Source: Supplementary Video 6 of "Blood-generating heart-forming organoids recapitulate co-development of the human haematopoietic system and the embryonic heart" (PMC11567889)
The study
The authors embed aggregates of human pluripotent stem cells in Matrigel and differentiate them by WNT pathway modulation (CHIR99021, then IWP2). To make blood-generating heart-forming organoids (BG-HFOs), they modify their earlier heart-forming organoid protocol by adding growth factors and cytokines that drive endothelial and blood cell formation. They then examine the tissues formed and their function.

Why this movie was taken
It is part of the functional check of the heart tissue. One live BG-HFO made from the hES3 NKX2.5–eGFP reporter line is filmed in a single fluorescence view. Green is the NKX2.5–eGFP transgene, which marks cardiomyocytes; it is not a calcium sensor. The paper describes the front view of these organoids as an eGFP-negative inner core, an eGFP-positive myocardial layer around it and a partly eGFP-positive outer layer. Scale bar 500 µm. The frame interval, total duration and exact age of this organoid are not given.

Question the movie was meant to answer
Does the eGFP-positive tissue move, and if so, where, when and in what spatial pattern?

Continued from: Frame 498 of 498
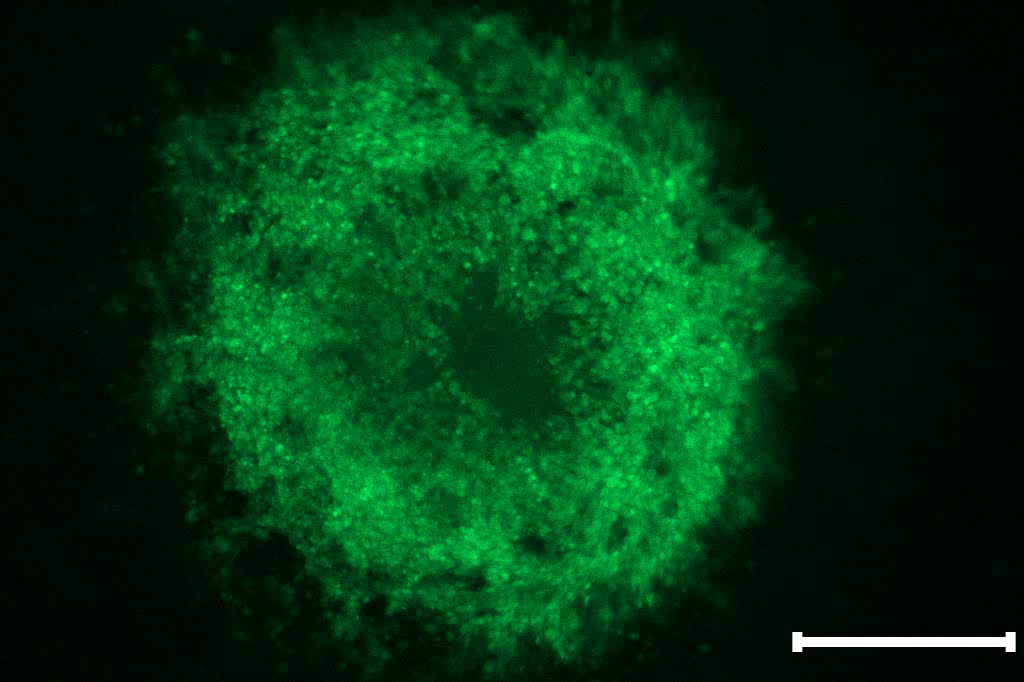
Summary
NKX2.5–eGFP cardiomyocytes form a continuous, loose-edged ring, about 1.3–1.5 mm across, around an eGFP-negative core. The ring beats repeatedly without visible stimulation. Each beat starts in the wall away from the broad dim inner zone, which loses about 9% of its area in the imaged plane. Neighbouring myocardium is drawn along the ring toward that wall, and the opposite flank moves one to two frames later. Tissue is displaced by about 9 µm on average and by 12–15 µm in the outer wall and far flank, about one cell diameter. The wall recovers first and the flank last, with the whole ring at rest about ten frames after onset. In cardiomyocytes generally, calcium-triggered sarcomere shortening and gap-junction coupling produce such motion; eGFP reports neither.

The recording opens in the tail of one beat. Fourteen complete beats follow, beginning near frames 12, 61, 88, 134, 183, 234, 282, 325, 364, 398, 417, 445, 462 and 481, and a fifteenth starts at 498. Spacings are about 49, 28, 46, 49, 51, 48, 44, 39, 34, 18, 28, 17, 19 and 17 frames. After one short early interval the rhythm is slow, then quickens. Beat size and duration hardly change, so the time is lost from rest.

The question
Yes, the eGFP-positive tissue moves, in brief, full beats separated by rest. The movie answers this clearly for whether and when. For where, shortening is concentrated in the bright myocardial band. It starts in one wall, runs round both arms of the ring and reaches the far flank last, in every beat. Frames 11–22, 182–193, 416–428 and 480–494 each show a complete cycle. The dim inner zone does not shorten; it stretches by about 2–3%, and the core border nearest the first wall is pulled outward by up to about 9 µm. Coordinated contraction from a stable initiation site is the best reading, and rest between beats argues against a continuously circulating wave. Related organoids show both circular beating and spread from an initiation point (PMC8192303). The pacemaker cells and the electrical path remain unseen. Without the frame interval, no beat rate or conduction speed follows.

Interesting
1. The rhythm speeds up late, from about 50 to about 17–19 frames per beat, with abrupt steps as well as a gradual trend. Pacemaker-like cells could be reaching threshold sooner through light-induced warming or intrinsic drift, and beat-rate variability is known in human embryonic stem cell-derived cardiomyocytes (PMC6773847). I am confident of the speeding up in frames but not of its cause. Time-stamped recording at controlled temperature, with varied light dose and a voltage dye, would test this.

2. The same wall leads every beat, and the far flank is stretched by about 1% before it shortens weakly. This favours delayed activation over a flank that is simply slow to recoil, though passive pulling contributes to its motion. Confidence is moderate, because the lag is only one to two frames. Fast voltage or calcium mapping with displacement tracking, then local pacing from the opposite side, would separate these.

3. The centre opens slightly while the band contracts. The band may be pulling on a passive, compliant middle because shortening is focused within the wall and not around the core like a sphincter. Confidence is moderate in one focal plane, since tilt or movement in depth could add to the apparent stretch. Fast volumetric imaging, stiffness mapping and labels for vessels or cavities would test it.

